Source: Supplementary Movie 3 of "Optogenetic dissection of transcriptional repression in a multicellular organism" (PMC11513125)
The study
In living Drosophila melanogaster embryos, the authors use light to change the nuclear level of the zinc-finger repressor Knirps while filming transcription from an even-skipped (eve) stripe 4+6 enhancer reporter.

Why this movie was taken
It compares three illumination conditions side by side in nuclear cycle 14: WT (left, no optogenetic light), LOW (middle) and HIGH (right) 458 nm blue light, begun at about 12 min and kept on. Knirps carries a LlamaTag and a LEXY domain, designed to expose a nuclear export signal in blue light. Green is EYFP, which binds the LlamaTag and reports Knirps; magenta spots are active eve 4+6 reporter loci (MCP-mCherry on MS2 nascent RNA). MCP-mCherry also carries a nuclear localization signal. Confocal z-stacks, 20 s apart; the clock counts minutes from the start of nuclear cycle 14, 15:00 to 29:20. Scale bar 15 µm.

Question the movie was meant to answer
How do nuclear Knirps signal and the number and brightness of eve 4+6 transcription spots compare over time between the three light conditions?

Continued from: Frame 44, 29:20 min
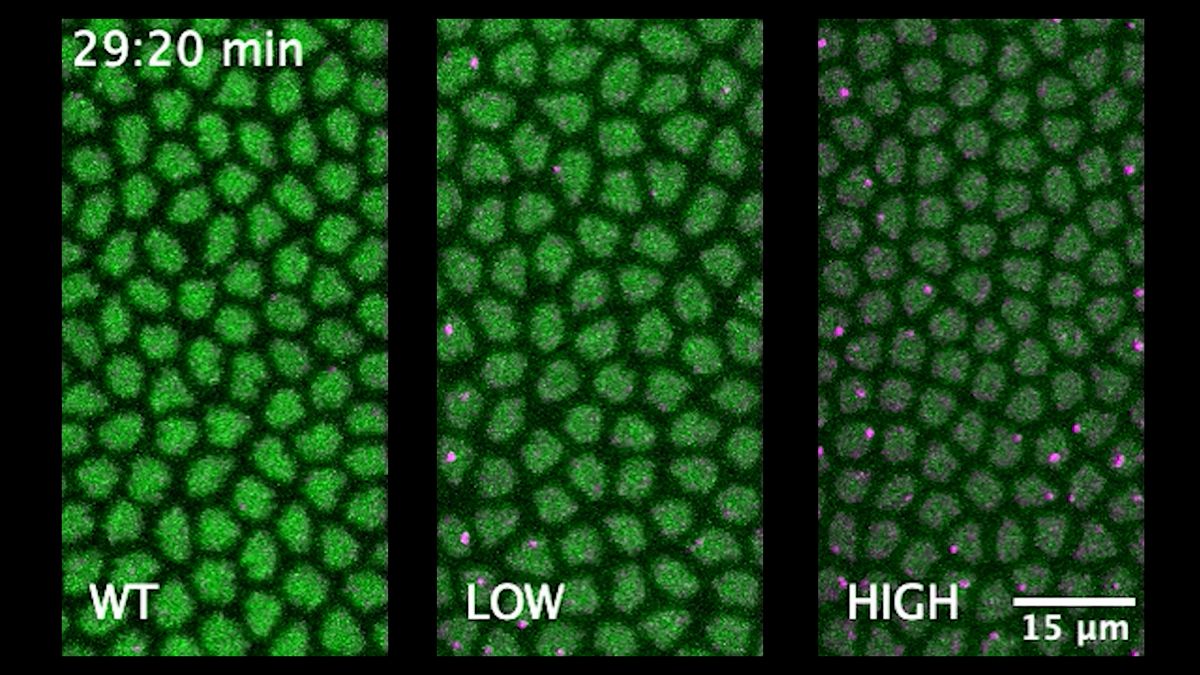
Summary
Knirps silences the eve 4+6 enhancer in a dose-dependent way, and blue light lowers that dose by sending LEXY-tagged Knirps out of the nucleus. At 15:00, about three minutes into illumination, nuclear EYFP was already highest in WT, intermediate in LOW and lowest in HIGH, while most WT nuclei still transcribed the reporter. Light lowered Knirps without stopping its accumulation: to 29:20, displayed nuclear EYFP rose steadily by about 45% in WT and LOW and 30% in HIGH. MCP-mCherry background changed little, so fading of that marker does not explain the rise or the spot losses. WT loci faded one by one; about a third of nuclei still had a detectable spot at 19:00, a quarter at 21:00 and few at 23:00. LOW loci declined at first, held their number from 17:00 to about 21:00 while switching off and on, then fell, with bright loci roughly halving between 23:00 and 25:00. HIGH gained loci until about 18:00, stayed widely active until about 25:00, then thinned, first in mid-field between 25:00 and 27:00. Accumulating Knirps probably contributes to the LOW loss; HIGH declined at a Knirps level that earlier permitted wide activity, so waning activators or another input probably contribute there.

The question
Nuclear Knirps ranks WT > LOW > HIGH throughout, and reporter activity becomes ranked in reverse. At 15:00 clear loci are similarly common in all three embryos (about 70 to 80 per field), but WT spots are faintest. Clear loci in WT, LOW and HIGH number roughly 29, 61 and 89 at 19:00; 6, 52 and 81 at 23:00; 4, 31 and 55 at 27:00; and 3, 18 and 37 at 29:20, by one fixed brightness threshold. WT spots dim before disappearing. Typical LOW and HIGH spots dim later, though some survivors stay bright, so number and brightness both change. The movie answers the ranking clearly, but the quantitative dose response only partly: there is one embryo per condition, no pre-light frames, and the dose itself drifts upward.

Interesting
First, LOW loci reopen after falling quiet (21:00–29:00) although nuclear Knirps is rising, not falling. Active and silent nuclei in a field also have similar EYFP. Intermediate Knirps may make bursts rarer or shorter without locking the enhancer off. In a companion movie of the study, turning light on lowers nuclear EYFP within 20 s and spots return over about 3 to 5 minutes, so silenced loci can reopen when Knirps drops. I am fairly confident of the switching, less of the mechanism. Test: track single nuclei and fit burst frequency and duration against EYFP.

Second, late HIGH activity persists toward both sides while the middle empties (from about 26:00). HIGH EYFP is highest from mid-field toward one side, so residual Knirps may be carving an interstripe, with survivors nearer stripes 4 and 6. In the study's unperturbed movie, spots likewise persist on both flanks of the Knirps band. Confidence is moderate for the pattern and low for the cause, since the orientation of these panels is unstated. Test: map loci along the body axis, with and without knirps.

Third, nuclear EYFP rises under continued light, in LOW and HIGH as well as WT. Continued synthesis probably raises the total while light sets the share kept in the nucleus, though EYFP capture could lag behind Knirps production. Confidence is high for the rise, moderate for the cause. It means that time and dose are mixed in this experiment. Test: raise the light during the cycle to hold nuclear EYFP constant, and compare with a LEXY-free control.

